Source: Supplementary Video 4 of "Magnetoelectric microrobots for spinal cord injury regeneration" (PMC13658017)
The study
The authors attach magnetoelectric nanoparticles (cobalt ferrite core, barium titanate shell) to human iPSC-derived neural progenitor cells, making cell-based microrobots called NPCbots, and test magnetic control and stimulation of them in culture, zebrafish and mice.

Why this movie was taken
It is a test of magnetic actuation inside a living blood vessel. NPCbots were injected into the duct of Cuvier of 2-dpf kdrl:mCherry zebrafish embedded in agarose. Blood vessels are red (mCherry); NPCbots are green (live dye). DA marks the dorsal aorta; a red arrow marks blood flow direction, left to right. A 50 mT rotating field (3 Hz in the text) was used with a 700 mT/m compensatory gradient. Yellow chevrons are labelled magnetic field gradients. The small arrows at the right, sometimes with a large yellow arrow, are added graphics, probably depicting the applied field and gradient (not explained). Stereomicroscope recording, played at 4× real time; no clock is visible in the two frames seen. Scale bar 10 µm.

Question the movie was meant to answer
How do NPCbots in the dorsal aorta move under the applied magnetic fields in the presence of blood flow?

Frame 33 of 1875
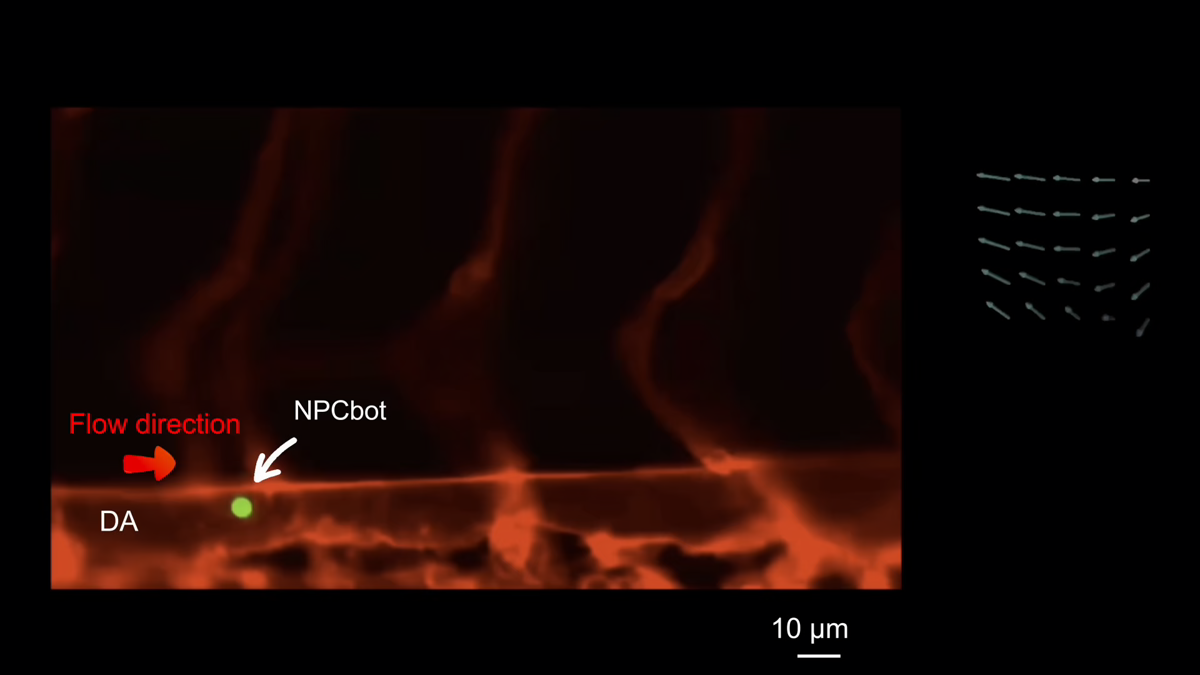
The trunk circulation of a 2-day-old zebrafish is the test channel here, and a human neural progenitor cell carrying magnetoelectric nanoparticles is the passenger. kdrl:mCherry marks endothelium, so the dorsal aorta appears as bright walls around a darker lumen. Intersegmental vessels rise from it along the somite boundaries, and venous endothelium, probably the cardinal vein or its plexus, lies beneath. At this age the aorta normally carries pulsatile blood from the heart toward the tail, fastest mid-lumen and slowest at the walls. Blood cells are unlabelled, so the flow itself is known only from the authors' arrow.

The cobalt ferrite cores let a rotating field apply torque to the cell and a gradient pull on it. Torque alone moves a cell little unless it can roll against endothelium, where drag is also weaker. The experiment asks whether these forces can hold or move the cell against the flow.

For now, a single live-dye-labelled NPCbot sits in the upstream part of the aorta, spanning roughly a third to half of the lumen and leaving room for blood to pass. It touches neither roof nor floor clearly, though a projection cannot exclude contact with a side wall. The field graphic points mostly upstream, but one frame cannot show whether the cell is drifting, held or rolling.

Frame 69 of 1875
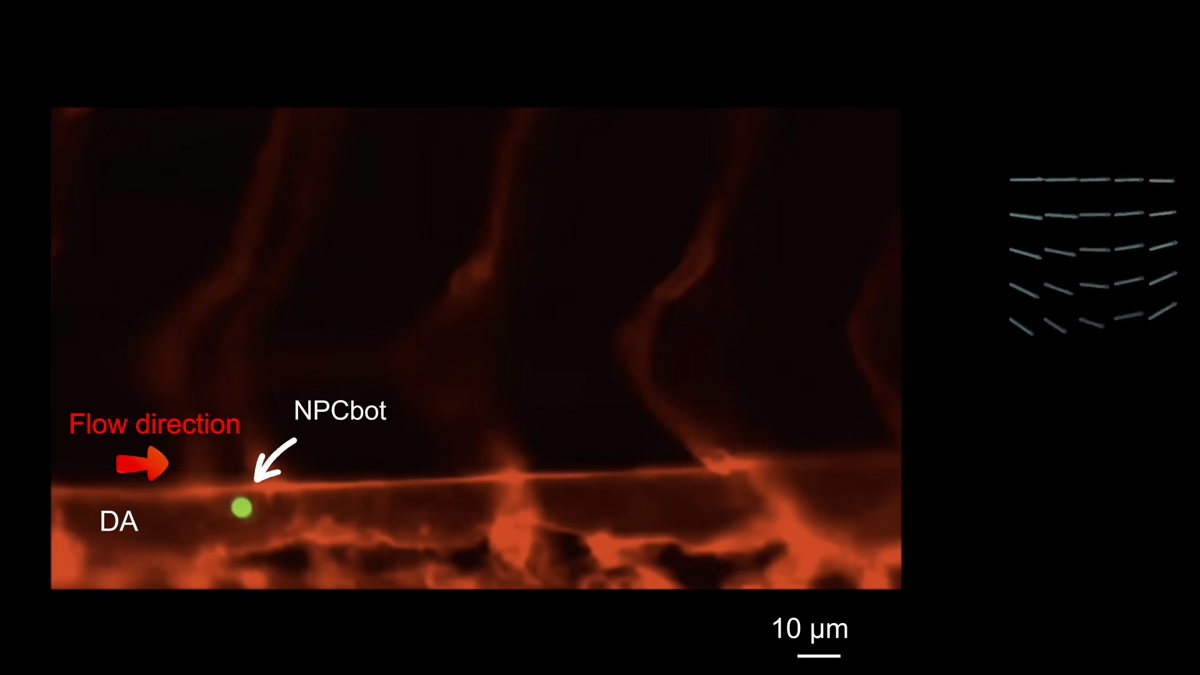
The NPCbot holds its place in the aorta over this interval, showing no drift with the blood and no advance against it, while the drawn field vectors turn through upstream, out-of-plane and axial orientations. The earlier upstream-pointing graphic was therefore probably just one phase of a rotating field, not evidence of a steady upstream pull.

A free cell in a 2-dpf aorta would normally be swept tailward within a heartbeat or two. If this is live footage, something must be balancing drag: magnetic force, adhesion to endothelium or a side wall, or locally weak flow. Torque need not displace a cell that is spinning without traction, and a round, evenly dyed cell would hide such spinning. The aortic walls also show no visible pulsation, so the image may simply be paused for labelling. Holding against flow is thus not yet demonstrated.

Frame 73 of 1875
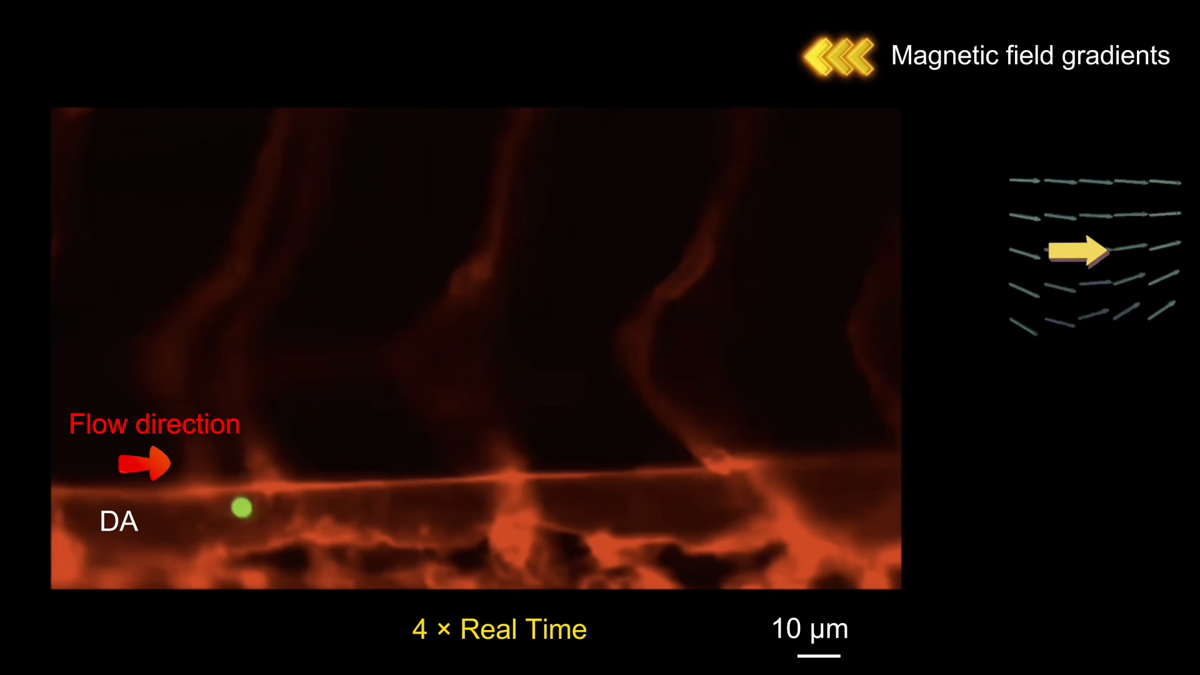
The NPCbot has still not moved: it sits at the same point in the aortic lumen, just below the root of an intersegmental vessel, and the endothelial walls are unchanged. The identifying label has gone and the "4× Real Time" tag has appeared, which strengthens the suspicion that the earlier stillness was a pause for labelling rather than holding against flow. This interval is too short to say more about the cell.

What is new is the stated force balance. The chevrons show the gradient directed upstream, so its pull on the cobalt ferrite cores should oppose blood drag. The large arrow points downstream and may mark the field's momentary direction or the intended travel.

As a rough guess, since particle loading is unknown, 700 mT/m gives a pull of piconewtons per cell, whereas typical mid-aortic flow gives drag of tens. Compensation would then probably need slower near-wall flow or rolling traction on endothelium.

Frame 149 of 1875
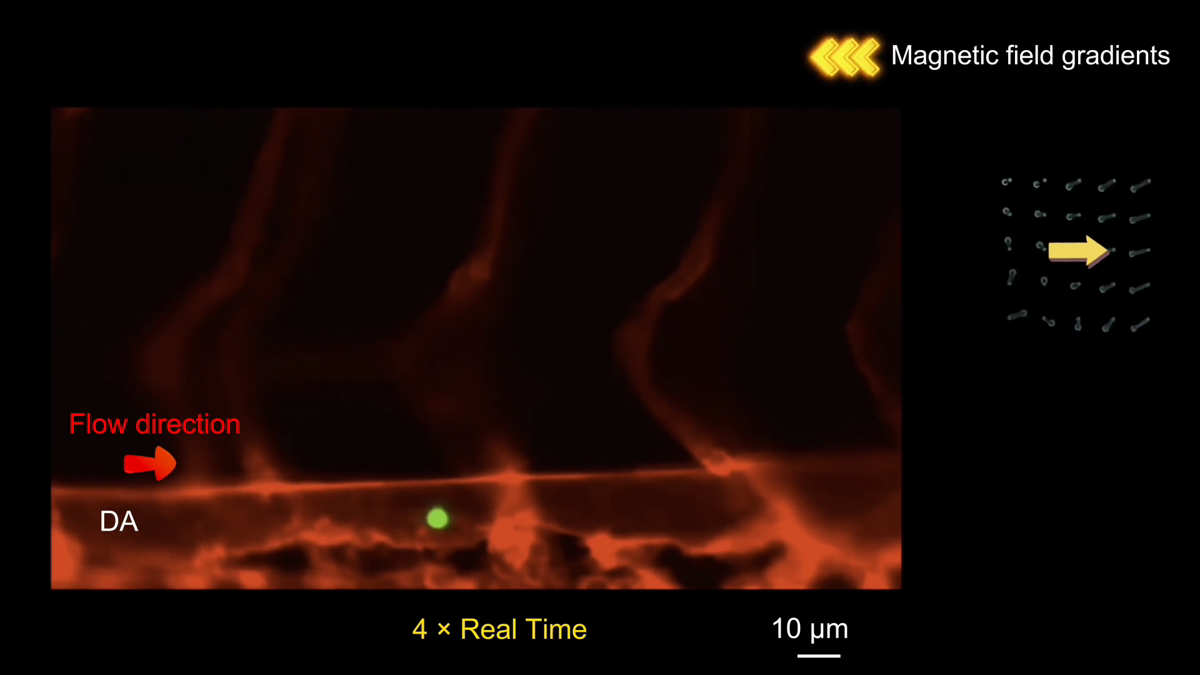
The NPCbot is now travelling tailward with the blood, against the upstream-directed gradient. It covers about 46 µm by the scale bar, from one intersegmental vessel root almost to the next. At 25-30 frames/s playback that is roughly 4-5 µm/s, whereas blood cells in an untreated 2-dpf aorta peak near 2.5 mm/s (PMC1955438). If flow here is normal, the cell is being strongly slowed, but a pull of piconewtons probably cannot do this mid-stream.

Rolling on endothelium is a better candidate: the cell shifts 2-3 µm away from the aortic roof, and its outline changes from round to slightly elongated and back, as a tumbling, uneven cell might. Weak flow or adhesion remain possible without a field-off comparison. The cell advances 7-15 µm each time the image refreshes, about every 2 s, and the standstills between are only the same image held.

The large arrow stays downstream while the field vectors rotate, so it probably marks intended travel. The earlier stillness was probably not sustained holding.

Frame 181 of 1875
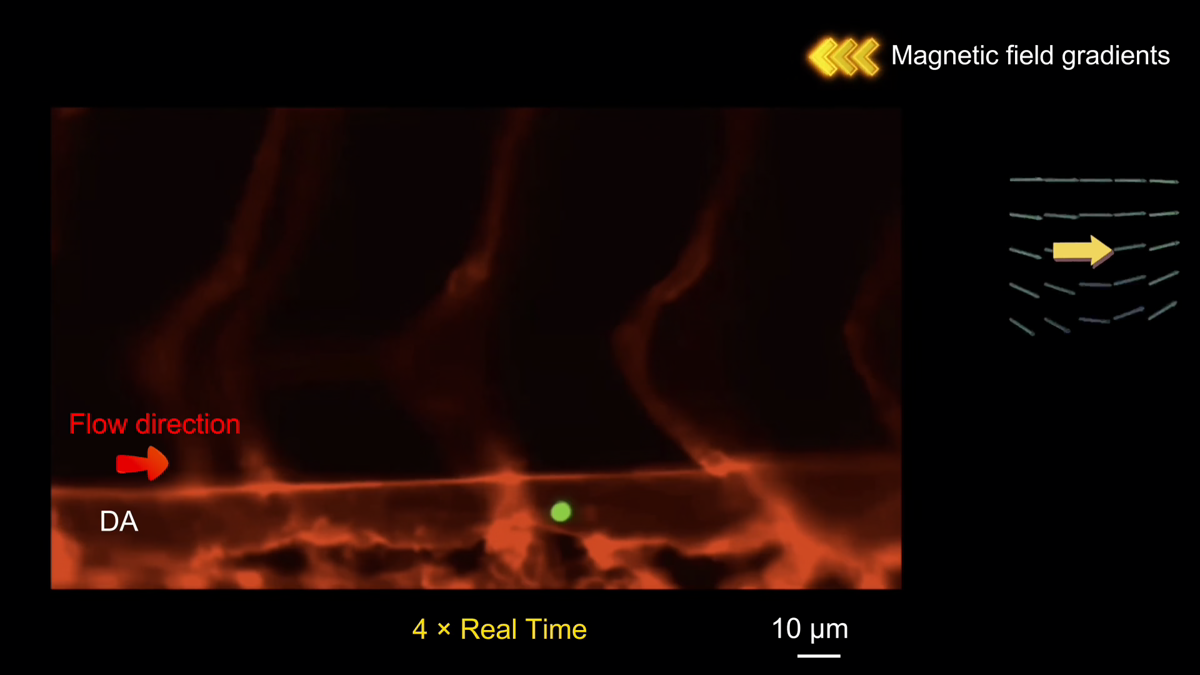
The NPCbot keeps moving tailward with the blood, gaining about 29 µm by the scale bar, or roughly 6 µm/s on the same playback assumption. That is close to its earlier pace and still far below normal aortic flow for this age. It passes the root of the next intersegmental vessel without entering, although the crossing itself falls between recorded positions. A branch this narrow would probably exclude so large a cell anyway.

The cell takes two steps, of about 11 and 18 µm, one per image refresh, while the drawn field turns. At this sampling a smooth drift and stick-slip on endothelium would look alike.

The cell also keeps a projected gap from both roof and floor. This weakens my suggestion of rolling along the floor, but rolling on a side wall remains possible. Slow flow and magnetic slowing are still not separable.

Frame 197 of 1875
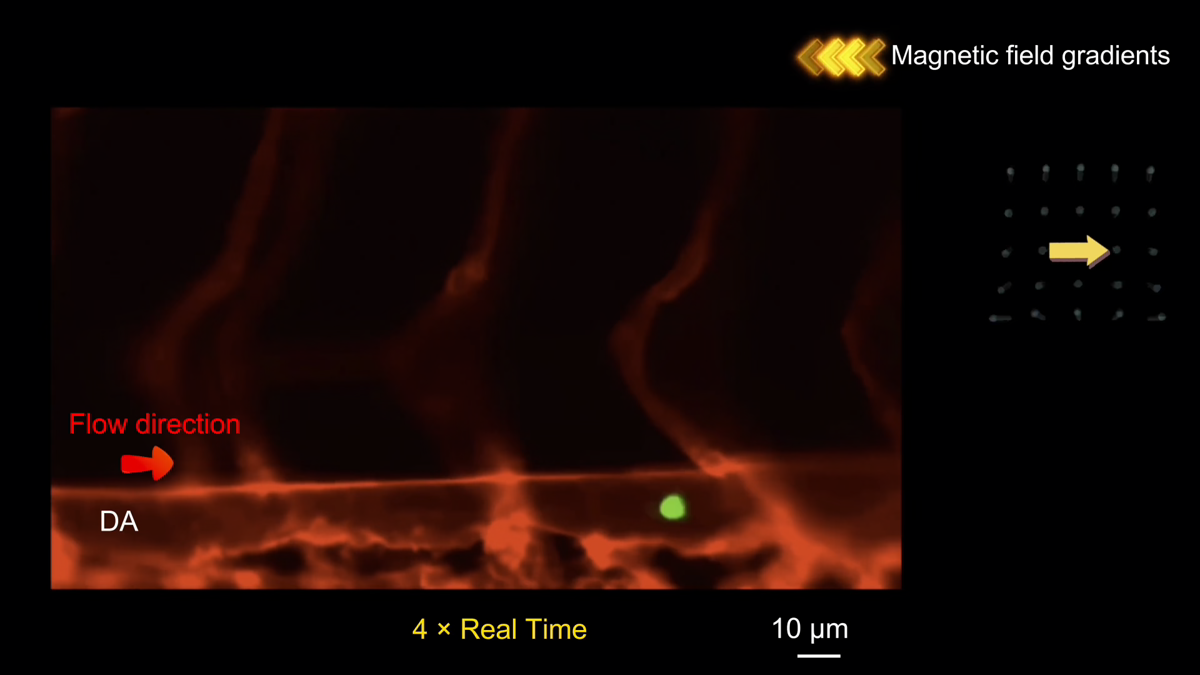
The blood and magnetic forces continue to carry the NPCbot tailward, against the direction of the gradient chevrons. The cell gains about 26 µm by the scale bar and now nears the root of the next intersegmental vessel. On the same playback assumption that is 10-12 µm/s, but the interval happens to span two image updates, of about 14 and 13 µm, so acceleration is not shown. Averaged with the previous interval, the pace is 7-9 µm/s, still very slow for an unobstructed aorta.

The cell stays near mid-lumen in projection. Its outline becomes broader and more angular, too fast for growth, so it has probably turned or shifted in depth. That allows tumbling or side-wall rolling but proves neither.

By this bar the cell is about 5-7 µm across. The NPCbot in the authors' saline movie also measures about 7 µm by that movie's own bar, so the two scales agree, although an error shared by both would not show.

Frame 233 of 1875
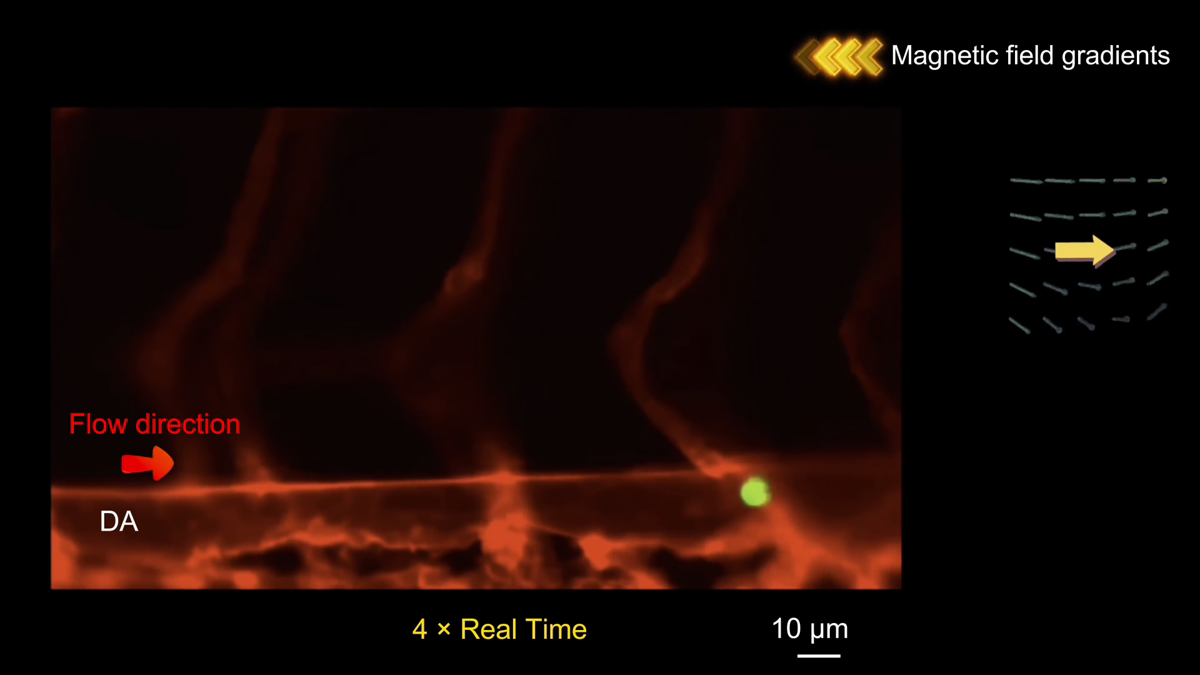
The NPCbot moves farther tailward with the blood, again against the gradient chevrons, and reaches the root of the next intersegmental vessel. It advances about 20 µm by the scale bar, or 3.5-4 µm/s on the same playback assumption, but unevenly: in one refreshed image the dye pattern has changed while the cell has not advanced, and the whole 20 µm comes in the next. A real pause of about 2 s therefore preceded the move, as uneven endothelium or pulsatile blood could cause. Spherical rollers on endothelial layers under flow are known to move unevenly (PMC8020797).

The cell is now closer to the aortic roof and overlaps the oblique endothelium at the branch. Flow diverted into the branch, or a slight turn of the cell along the wall, could lift it this way, but entry is not shown.

The drawn vectors swing between the vessel's axis and the viewing direction. If the graphic shares the fish's orientation, the torque would roll the cell along a side wall, not the roof or floor. That fits its mid-lumen path and the return to a rounder outline, though drift in slow blood would look the same.

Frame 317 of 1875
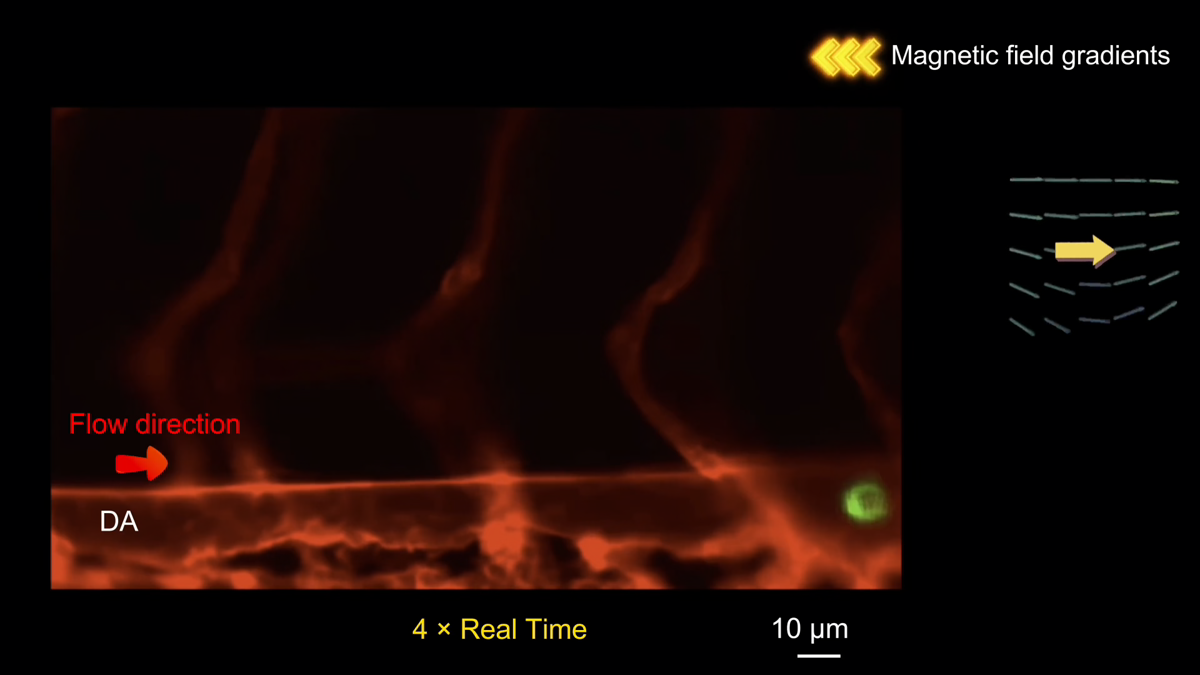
The NPCbot does not simply ride with the blood here: it first backs upstream about 8 µm by the scale bar, the direction the gradient should pull it, then moves tailward again past the intersegmental vessel root without entering. This is the first upstream step I can see, and it weakens my picture of steady tailward carriage. Magnetic pull or rolling could exceed drag briefly, but retrograde motion of aortic blood between heartbeats, known at this age (PMC1955438), could do the same.

The cell next barely moves, shifting about 1 µm beside the oblique endothelium at the branch while its dye image changes, so this pause is real. It then gains about 23 µm in two steps. Brief contact with this wall would explain the pause and release, though no attachment is visible.

After release, the cell looks wider, dimmer and hollow-centred. The endothelium of this downstream stretch is also blurred while the stretch behind it is sharp, so the cell has probably left the focal plane. Out-of-focus NPCbots in the authors' saline movie show similar broad, hollow dye patterns, so this is not good evidence of rotation.

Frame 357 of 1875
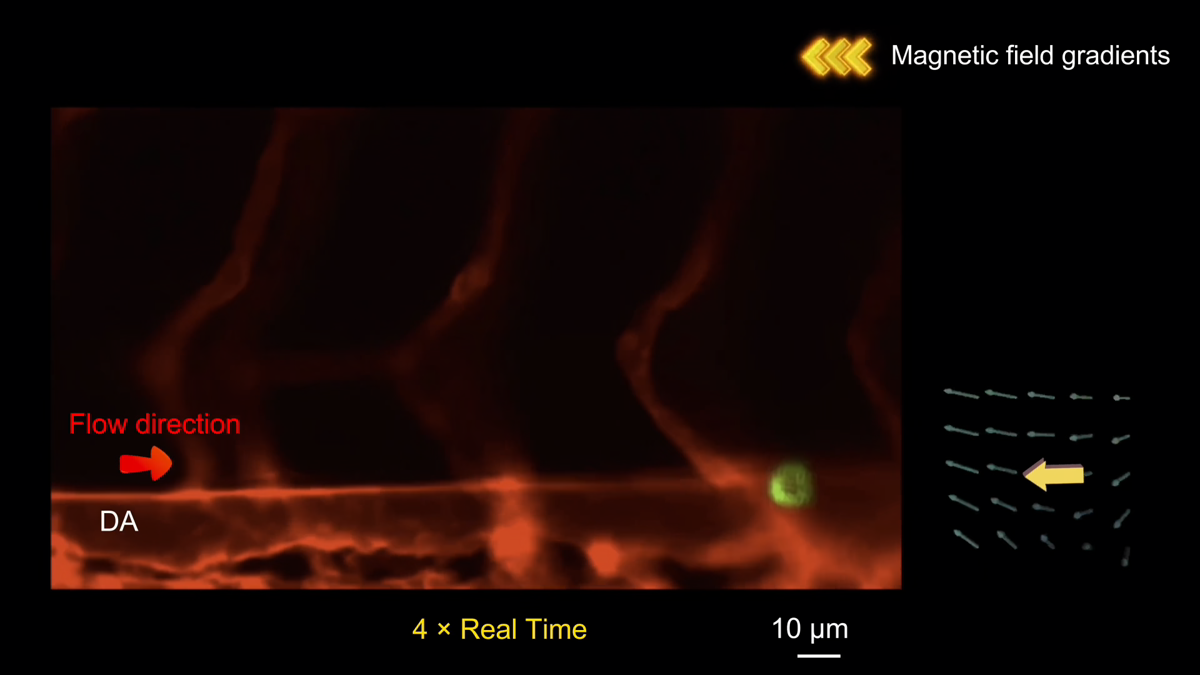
The NPCbot now reverses and travels upstream, against the marked blood flow. It first drifts a little farther tailward and toward the aortic roof, until part of it passes out of the recorded stretch, so its turning point is not seen. It then appears about 24 µm upstream relative to the endothelium, just past the last intersegmental root. The whole vessel shifts about 3 µm the other way, so fish movement cannot explain the return. The aortic walls blur in the same image, however, so refocusing or an unrecorded gap may lie within this one large step, and I would not read a speed from it.

The gradient chevrons stay upstream throughout, but the large arrow flips before the reversal. Gradient pull alone therefore does not account for both directions; reversed rotation, giving rolling traction on endothelium, is now the better explanation, probably with the gradient helping. In the authors' saline movie, without flow, NPCbots likewise travel along a drawn field arrow and reverse with it. Slack flow could still contribute here.

The cell looks about 10 µm wide, but it and the walls around it are out of focus, so this is probably not its true size.

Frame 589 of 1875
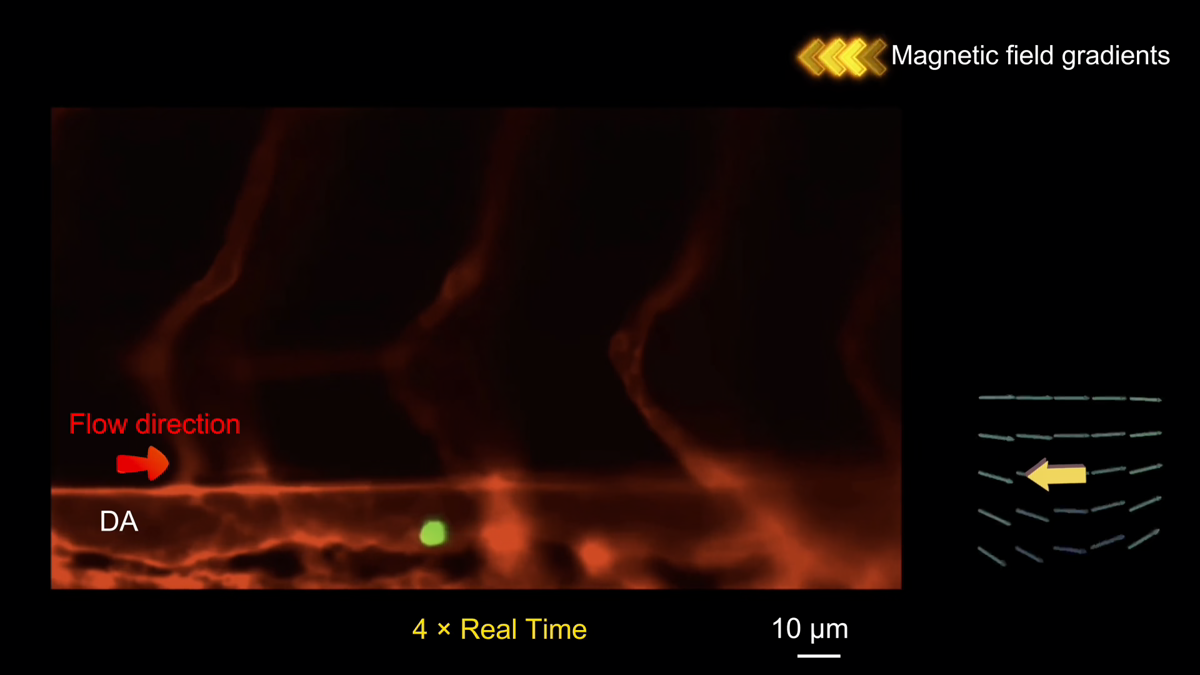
The NPCbot keeps travelling upstream along the aorta against the marked flow, gaining about 83 µm relative to the endothelium, or 2-3 µm/s on the same playback assumption. Its pace is nearly even, and it passes an intersegmental root without entering. At typical heart rates for this age the run spans dozens of beats, so brief slack flow no longer explains it. Either the magnetic drive steadily exceeds drag, or flow at the cell is persistently weak or reversed.

The cell descends from the aortic roof toward the floor, rises 3-4 µm at the branch, then nears the floor again. Slower blood and endothelial traction there would help, but rolling is unproven: rolling without slip at 3 Hz would be over 20 times faster.

The dye becomes compact and brighter, only about 7 µm wide, as the cell moves into the upstream stretch where the endothelium is sharply focused. The aorta is probably tilted against the focal plane, so the cell's apparent width follows its position along the vessel.

